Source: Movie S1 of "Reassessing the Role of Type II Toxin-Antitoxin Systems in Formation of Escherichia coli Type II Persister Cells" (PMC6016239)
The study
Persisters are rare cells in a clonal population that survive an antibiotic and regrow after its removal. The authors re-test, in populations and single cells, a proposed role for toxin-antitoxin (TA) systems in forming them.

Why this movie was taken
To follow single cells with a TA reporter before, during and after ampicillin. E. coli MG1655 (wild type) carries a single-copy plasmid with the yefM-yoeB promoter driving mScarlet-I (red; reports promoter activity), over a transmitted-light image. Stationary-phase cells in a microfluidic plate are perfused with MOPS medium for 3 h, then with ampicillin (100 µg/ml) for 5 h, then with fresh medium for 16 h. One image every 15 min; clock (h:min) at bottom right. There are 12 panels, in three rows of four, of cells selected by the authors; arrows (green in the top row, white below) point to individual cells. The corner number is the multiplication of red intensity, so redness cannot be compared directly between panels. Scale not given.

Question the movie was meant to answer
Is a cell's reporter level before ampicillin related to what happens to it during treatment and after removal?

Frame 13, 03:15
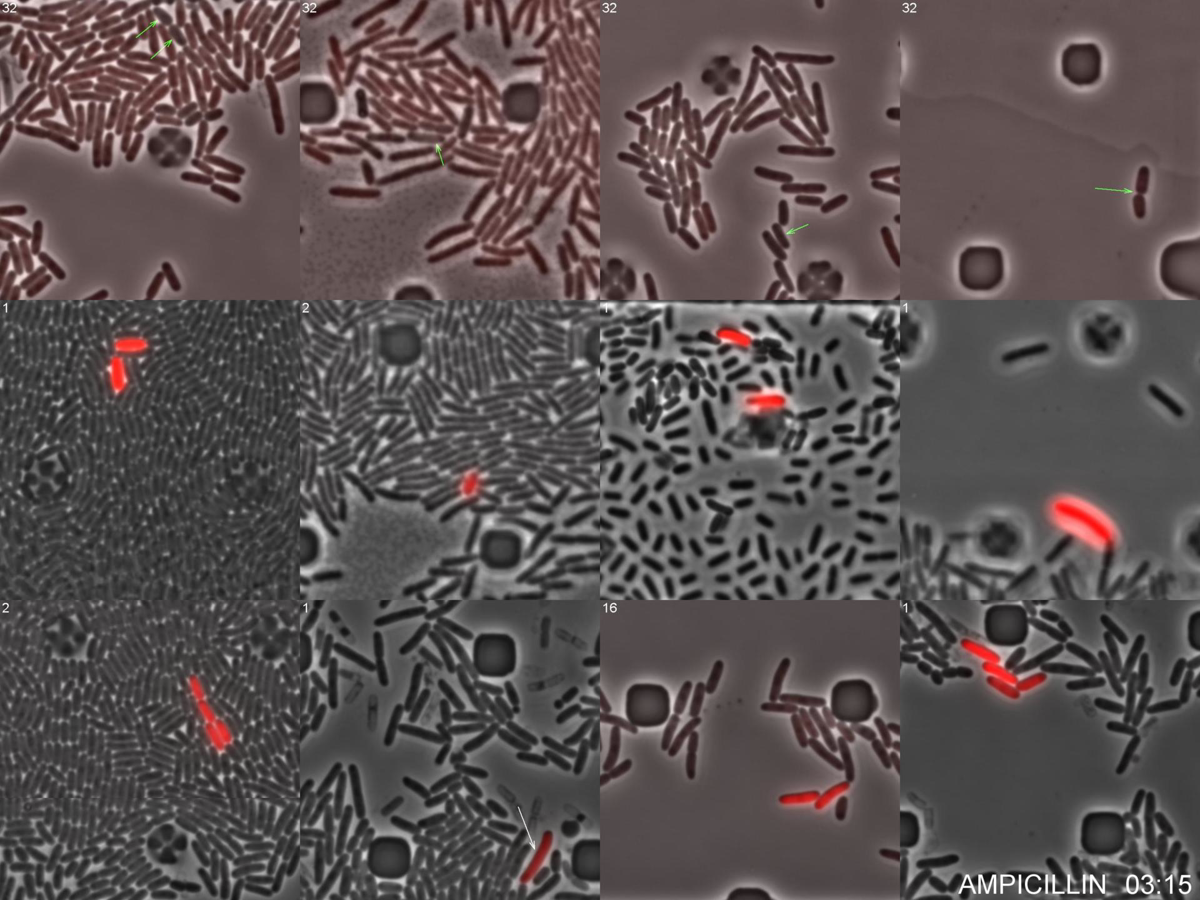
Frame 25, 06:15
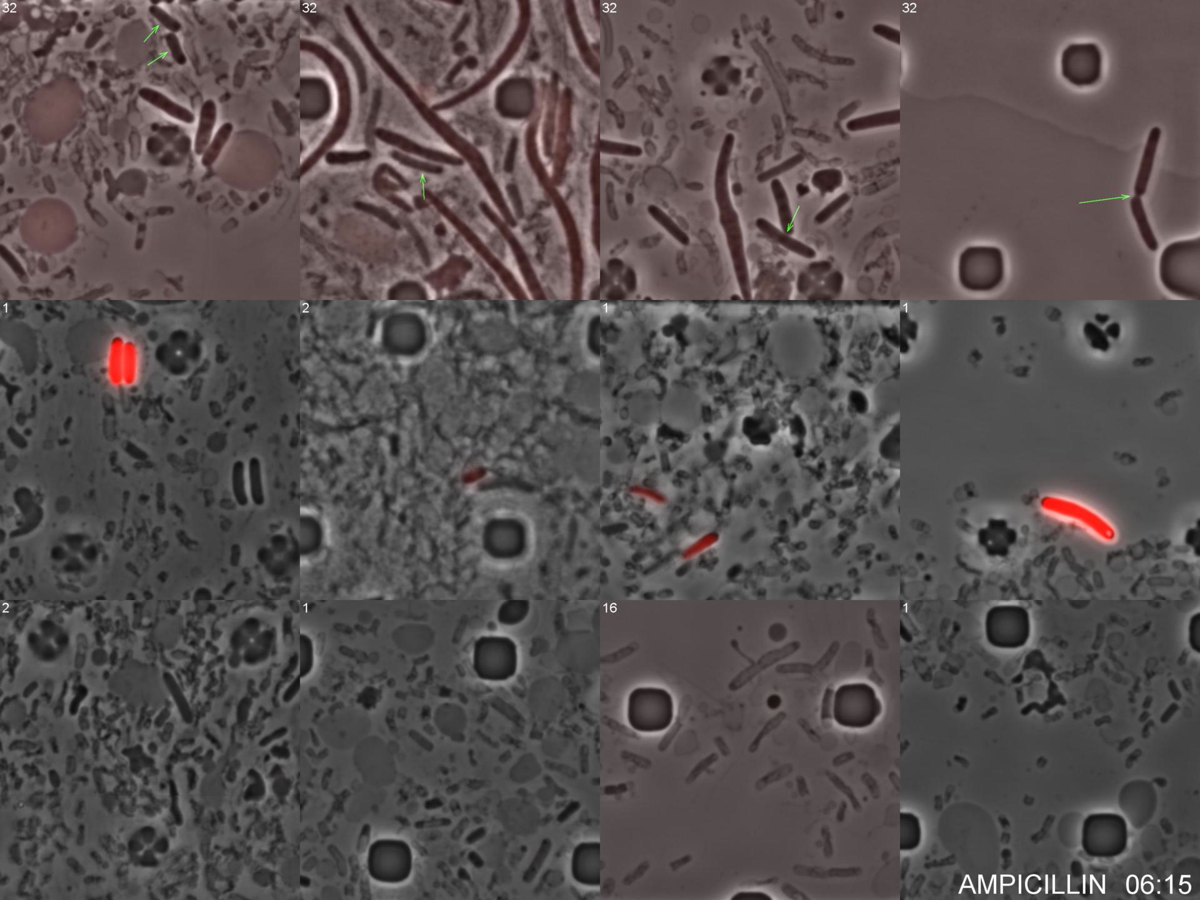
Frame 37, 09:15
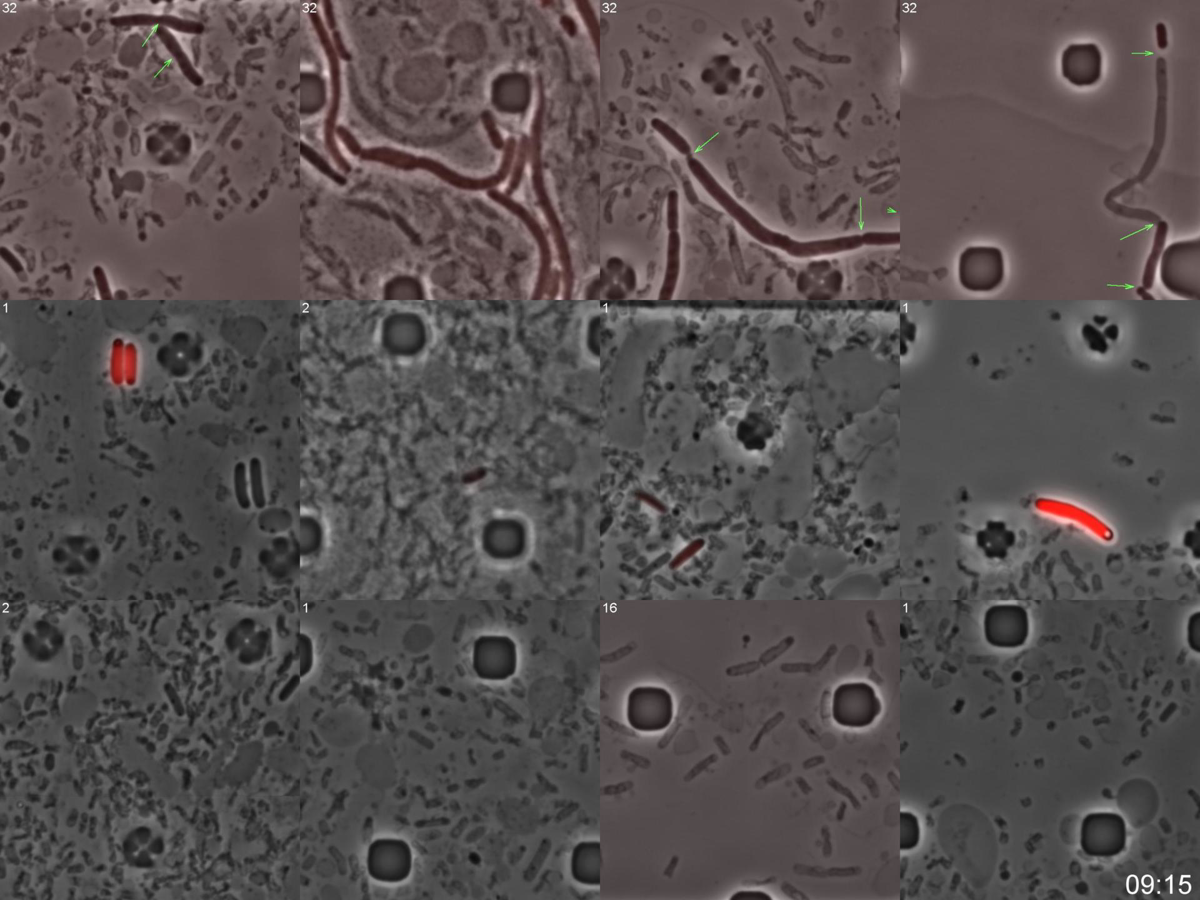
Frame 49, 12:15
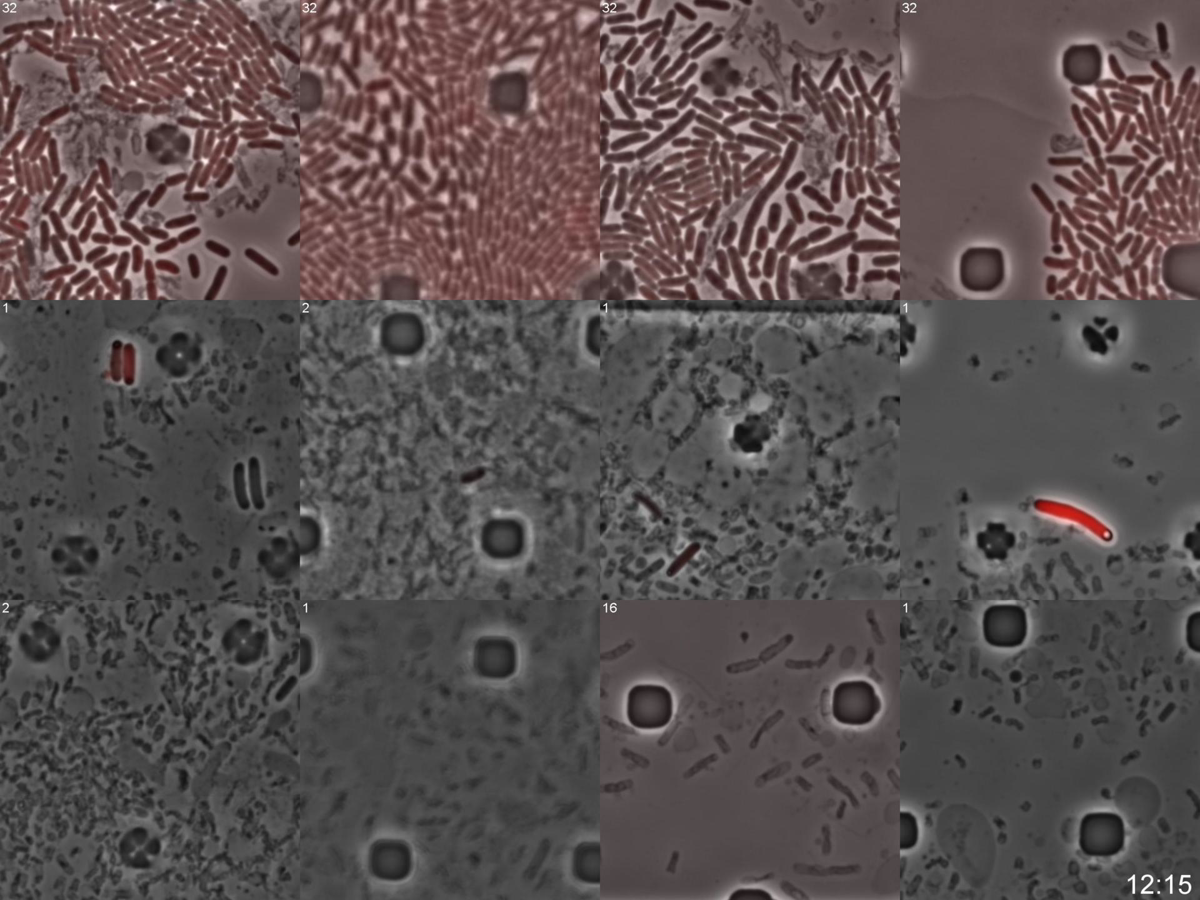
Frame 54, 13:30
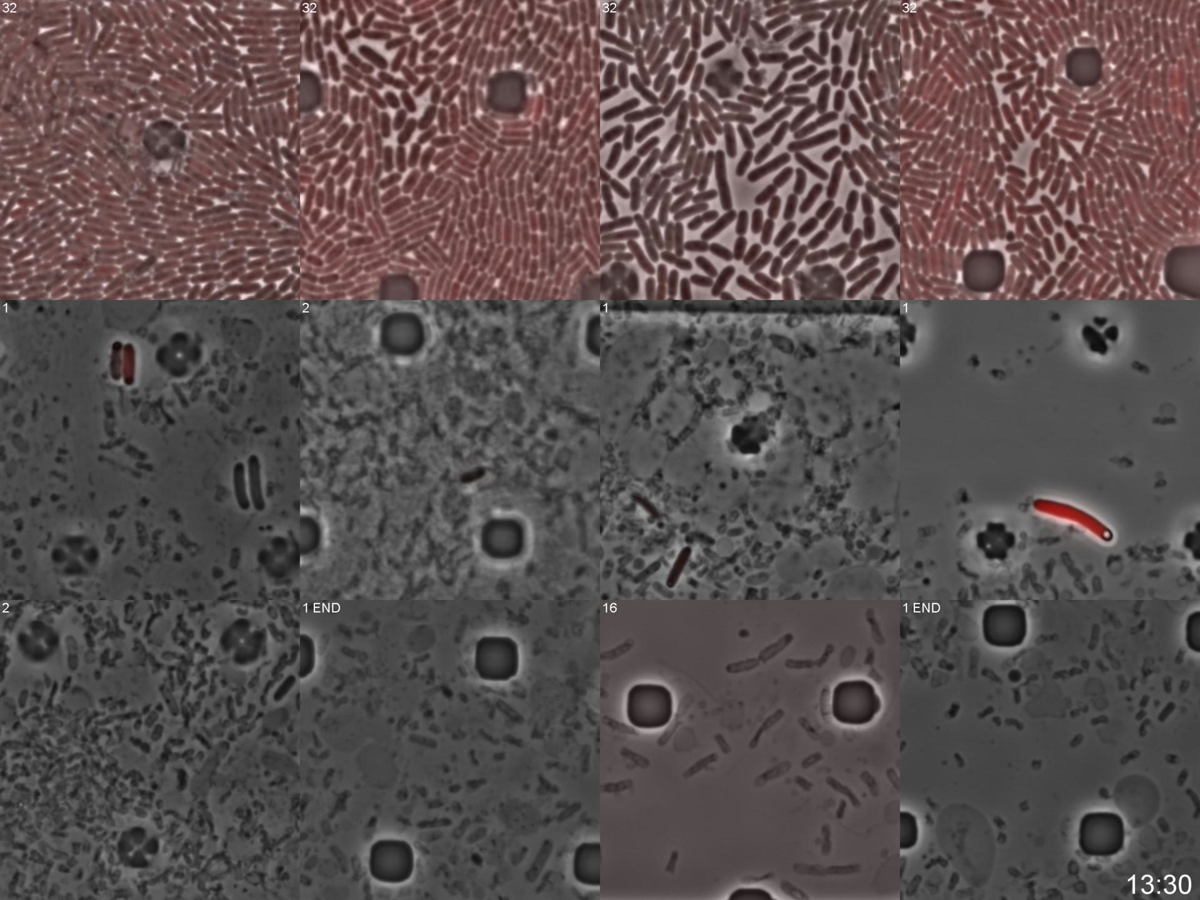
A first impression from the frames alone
Phase-dark bodies enlarge into cup shapes around a pale vacuole late in ampicillin, then vanish after removal. Compact dark bodies near the pillar are present at 06:15-07:00. One becomes a crescent at 07:30, a larger cup around a pale interior at 08:15, and is larger still at 09:00. By 09:15 it is gone and pale rounded remnants lie there. Most neighbours had lysed hours earlier. This looks like a wall-deficient cell (spheroplast or L-form-like) that stays dense and keeps enlarging while a vacuole grows inside. That is a third response to the drug, distinct from rapid lysis and from intact rods, and the notes do not describe it. Vacuolated spheroplasts are known for beta-lactam-treated bacteria. Active growth here, rather than passive swelling, is inference.

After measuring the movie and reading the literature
Wall-damaged bacterium enlarges in ampicillin, then vanishes
While ampicillin was killing most neighbours, one compact bacterium that seems to have lost its rod-shaping wall grew about fourfold in dark area over three hours and then disappeared; 8 of 15 such bodies that could be followed also gained dark material (this one included), and none was seen to regrow.

First, what could not be tested. There is no wall or membrane stain, no linear mass measure, no arm with continued drug and no second movie. Wall loss, true growth and the effect of drug removal are therefore inferred or open.

The observation is real but needs correction. In the middle-row third panel most rods have lysed by about 05:00, and a few compact dark bodies remain. The first reader joined at least two. Body B hugs the pillar and is lost by 08:15; body A, about 80 px to the right, makes the cup.

Body A's dark area rises from 201 to 798 px between 04:45 and 08:00, and its integrated darkness 4.1-fold, at 0.444 per h. Its darkness had fallen in the preceding half hour; counted from 04:15 the rate is 0.37 per h. Non-growing cells are flat, and one surviving filament grows at 0.26-0.30 per h. Pre-drug panel totals rose at 0.29-0.54 per h. The dark part itself grows, which is what the first reader asked for as a test against passive inflation.

Is A typical? I tracked all panels and kept, by eye, 15 probable wall-deficient bodies in 7 of 12 panels. Eight of 15 gained darkness (seven at every threshold in a check, plus A). Seven did not, or changed with threshold. The median is 0.18 per h, A is the fastest, and only 4 of 15 reach the pre-drug range. Continued enlargement is thus a repeated response, but A's rate is the extreme.

The vacuole claim is weak. The pale part is a bay open on one side, with puncta and later a thin centre. After 08:15 A flattens, its darkness stops rising, and it is gone by 09:15. All five of the 15 bodies still present at 08:00 were lost by 09:15, but eight of 15 were lost in the drug, so removal is not shown to matter. Passive swelling remains a fair reading for the bodies that did not gain darkness and for A's last 45 min.

The source paper does not describe these bodies in its text, Fig. 4, or the supplements I opened. The biology is known. PMC12074638 shows E. coli growing in ampicillin with L-form-like shapes, and shape changes in non-survivors; PMC7991099 shows similar forms in the same plate type. What is left as new is small: one measured growth curve of a doomed cell and a count of 8 in 15. A membrane dye, quantitative phase imaging and an arm with continued drug would settle the rest.

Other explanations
1. Passive swelling of a dead or leaky spheroplast, about 10% for A. For: A's area grows while darkness is flat after 08:15; 7 of 15 bodies show no consistent gain; some bodies pale as they widen (top-third: mean grey 31 to 44); the bottom-first body changes sign with threshold (-0.12 to 0.17). Against, for A: from 04:45 to 08:00 it stays equally dark (mean grey 38 and 35) while area rises fourfold.
2. Fusion with neighbouring wall-less bodies, about 5%. For: 15 min sampling, many neighbours. Against: A's rise from 04:45 to 08:00 is smooth, without one large step.
3. Debris collecting on the object or pillar, about 3%. For: debris is everywhere; B touches the pillar. Against: A is smooth-edged, has its own halo and lies away from the pillar.
4. Focus or display change, about 2%. Against: pillar and background steady.
Separate, not exclusive: an internal vacuole or widened periplasm that pushes the cytoplasm into a crescent, about 30%. For: crescent, puncta, pale centre from 08:30; vast periplasm published in the same plate type (PMC7991099). Against: open bay, no outline resolved, and the dark part grows too. Needs a membrane and a periplasm marker, which the movie lacks.

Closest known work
Nearest opened: PMC12074638 (eLife 2025; passages). E. coli MG1655 and MF1 in a microfluidic device with ampicillin: some growing cells take L-form-like shapes, go on growing and dividing in the drug, and some return to rods; cell size over time is plotted for growing persisters; in M9, radical shape changes also occur in many growing cells, including non-surviving ones. Left as new here: a size and darkness curve for one wall-deficient cell that did NOT survive, and a count (8 of 15) in MOPS medium. I did not check all of that paper's figures and videos, so even this may be present there.
PMC7991099 (2021; passages): E. coli in the same plate type with penicillin G or other inhibitors, sucrose and magnesium; amoeboid L-forms under 0.7 um, large spheres with a vast periplasm at 1.1 um; in air most lysed within 12 h; in low magnesium whole-cell area outgrew cytoplasm and cells lysed after 6 h. Differs: drug, medium, osmotic support.
PMC8372035 (2021; passages): bulging, swelling and lysis under cephalexin, also ampicillin; swelling over minutes, not hours.
Abstract only: PMC7264237 (vacuoles in enlarging spheroplasts), PMC9603335 (L-form growth of E. coli in meropenem), PMC6463199 (giant E. coli protoplasts reverting). Lead that could not be opened: PMC7008213, L-form growth in low-osmolality medium.

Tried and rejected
Growth at the pre-drug rate as a general rule: rejected, 4 of 15. Rupture set off by drug removal: not supported, 8 of 15 lost in the drug; all 5 present at 08:00 were lost by 09:15, but there is no arm with continued drug. First count of round bodies: picked up pillars and wide rods, not used. Red as an independent mass marker: A's panel is at gain 1 and red minus blue is 0; in one gain-32 body red fell while area rose (7,048 to 1,736, frames 21-25). That goes against continued reporter build-up in that body, but bleaching or leakage could also do it. Body B: -0.07 to 0.25 per h depending on threshold, because it merges with the pillar. The top-third persister track in a check failed and was dropped. Full-length tracks of A in a check jumped when its interior paled or a neighbour touched it; the a check track was kept because the images show one object.

